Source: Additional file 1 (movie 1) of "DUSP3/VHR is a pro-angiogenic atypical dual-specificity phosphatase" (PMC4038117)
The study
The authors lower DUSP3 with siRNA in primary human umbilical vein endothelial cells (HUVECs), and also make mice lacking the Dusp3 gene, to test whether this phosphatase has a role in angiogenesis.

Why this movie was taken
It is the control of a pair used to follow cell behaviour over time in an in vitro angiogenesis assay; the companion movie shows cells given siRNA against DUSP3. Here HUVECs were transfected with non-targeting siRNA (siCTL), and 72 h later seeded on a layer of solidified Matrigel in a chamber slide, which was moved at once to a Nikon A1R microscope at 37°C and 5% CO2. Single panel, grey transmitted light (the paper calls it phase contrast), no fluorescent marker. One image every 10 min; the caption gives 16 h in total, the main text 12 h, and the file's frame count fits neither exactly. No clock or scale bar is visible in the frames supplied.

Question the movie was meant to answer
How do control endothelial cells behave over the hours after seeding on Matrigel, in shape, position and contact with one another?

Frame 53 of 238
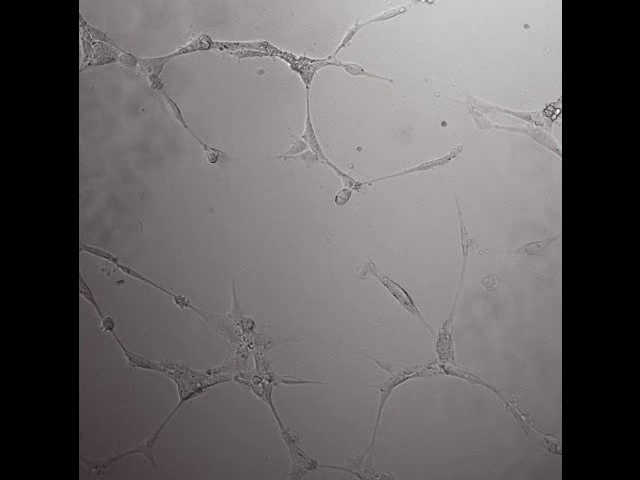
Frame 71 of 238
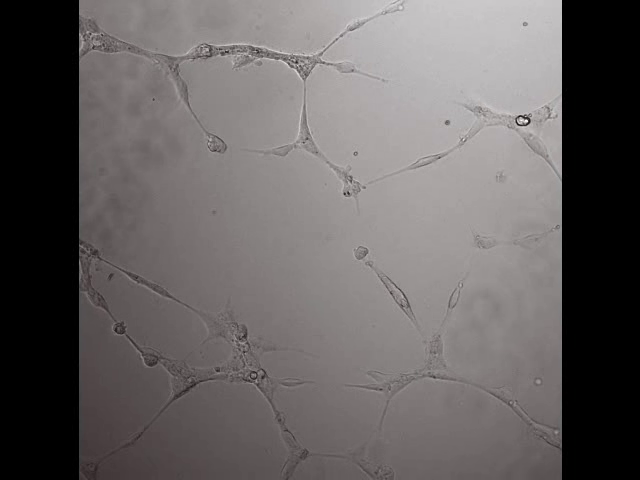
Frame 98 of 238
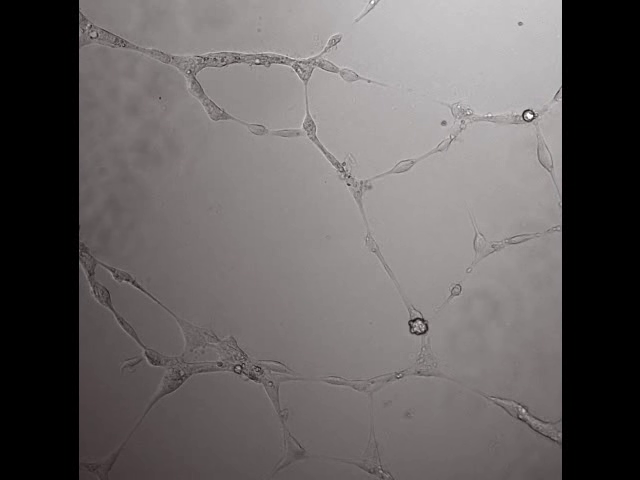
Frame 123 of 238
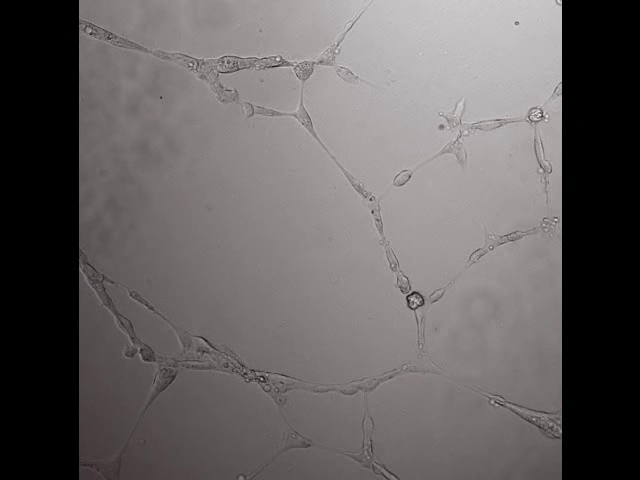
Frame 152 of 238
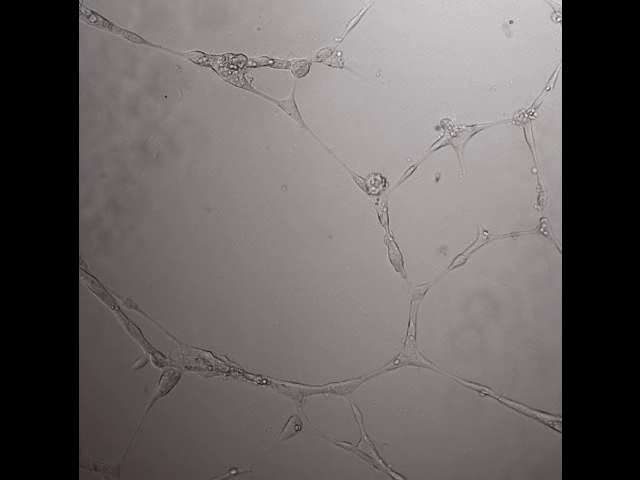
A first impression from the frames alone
Three arms converge on a dying cell, and a stable Y-junction is left where it sat. Seen: the lower-right spindle blebs and condenses by 89. The central chain's tip reaches the body at 95-98. The right-hand arm ends beside it at 116-123, and the lower branch sends a narrow process up to it in the same period. The body then moves off (129-136), and the three arms are joined near the vacated spot. Known: dying cells in other systems release find-me signals, and a contracting corpse can pull on matrix and neighbours. Inference: the corpse may act as a temporary organising node, by chemical attraction, by local gel strain or as a physical foothold, so that a death helps build a branch point. Chance is possible because the dead spindle's old track already pointed at the chain.

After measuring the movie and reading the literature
Dead cell at a junction that already existed
A cell in a vessel-like network collapses and apparently dies exactly where it already met two neighbours, and living cells soon refill its old path and rebuild the three-way junction, so this single event gives no good reason to think the dead cell called them there.

The first reader saw a dying endothelial cell around which three network arms gathered, leaving a Y-shaped junction when the corpse moved off, and asked whether the corpse had organised the branch. No test of cause is possible on these films: there is one such event, no death marker and no perturbation. The sequence is largely visible; what is missing is the time before it.

The file shows 96 images, each repeated two or three times, so about 2.5 frames are ten minutes. From about frame 28, the spindle's lower end, the right-hand cell and the lower cell meet or nearly meet at one place; at 71-83 the Y is plain, though at 61 small gaps show. The spindle blebs at 83 and by 86 has drawn back into its own foot there. So two of the three arms did not come to a corpse; the corpse formed between them.

The central chain is the only new link. Its tip was already closing on the spindle's upper end before death (about 30 px at 53-68, 6 px at 83; a check, noisy). Afterwards the empty stretch of the old track shrank from 47 px at 86 to zero at 98, along nearly the same line, 58 against 56 degrees. It was filled from both ends: at 93-96 a living cell emerges from beside or beneath the body and extends up to meet the chain. This reads as refilling of a vacated track. Against that reading, closing was faster after death than before, and somewhat faster than in a corpse-free gap elsewhere (about 25 px in 20-30 min), so some influence of the corpse is not excluded.

Of three other corpses followed, none drew a clear new arm: one on the right-hand node, one at the lower node, where the returning right arm rejoins some 50 px away, and one in the DUSP3 knock-down film, where a three-way node also forms with no corpse at it. That is too few to measure a bias. The Y was not stable: its right arm was detached at 163-181 and rejoined at 183.

The source paper pictures the body and later node in Figure 2Bi without comment; Figure 1C gives end points only. The general idea is in print: Weihua et al. 2005 (not opened) and, very closely, PMC13026904, in which an added apoptotic cell on Matrigel links two HUVEC sprouts that join when it is displaced. This film adds one ambiguous spontaneous case. A test would need single-cell killing within cords, with living round cells as controls.

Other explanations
1. Attraction by find-me signals or vesicles (about 10%). For: faster closure after condensation; reported for HUVEC. Against: two of three arms were there first; 0 of 3 other followed corpses drew a clear new arm: lower node (412,338) from 176, where the right arm rejoined the cord at about (415,288), some 50 px away; right node (513-537,115), frames 53-123; S2 branch. N is too small to measure a bias, and late corpses on the cords (204-238) were not followed.
2. Physical foothold or spacer (about 10%). For: arms abut the body at 98-126 and the junction rises with it. Against: the right arm later detaches from and rejoins the node with no body at the contact.
3. Overlap only (about 5%): the body may lie above the cells and hide the junction. For: it slides along the chain at 128-143 and later lifts off; a cell emerges from beneath it. Single focal plane, so height is unknown.
4. Living rounded or dividing cell: unlikely; scalloped and refractile from 86 to about 143, close to 4 h, without respreading or dividing. No death marker.

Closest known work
PMC13026904 (opened; 2026): HUVEC on Matrigel, time-lapse; an added apoptotic endothelial cell linked two nascent sprouts by 40 min, and the sprouts joined together after it was displaced; bifurcations rose at least fourfold when apoptotic cells were added to tubulogenesis-defective cells. Same: the claimed sequence, cell type and gel. Differs: apoptotic cells were added from outside after astrocytoma-matrix anoikis; here one cell dies spontaneously in its own network at an existing node. Left as new: only that spontaneous, in-place setting, with cause unshown.
Weihua et al. 2005, Cancer Res, 'Apoptotic cells initiate endothelial cell sprouting via electrostatic signaling' (not opened; cited in PMC13026904 for sprouting within 200 um).
PMC4133044 (opened, passages read): strain-bridging model, cells preferentially follow stretch lines across a gap; fits the ordinary explanation; no dead cells in the passages read.
PMC6327038 (not opened, abstract opening only): force-driven matrix reorganisation in endothelial networks.

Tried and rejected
Kymographs along the chain and right arm: the moving network leaves the fixed line, useful only around 83-123. The right-arm path score (1.00 from 53 to 123) is not relied on: its wide band scores 1.00 even at 61, where a small gap is visible. Automatic dark-ring search for all corpses mixes corpses with granular live cells, image edges and the passing fibre; no statistics drawn. Debris speck as drift marker: the tracker jumped; rejected. Automatic gap score on the corpse-free loop was noisy, so a check was read by eye; that lowered my first estimate of its gap from about 32 to about 25 px. Splicing: repeats are simple 2-3x frame duplication.

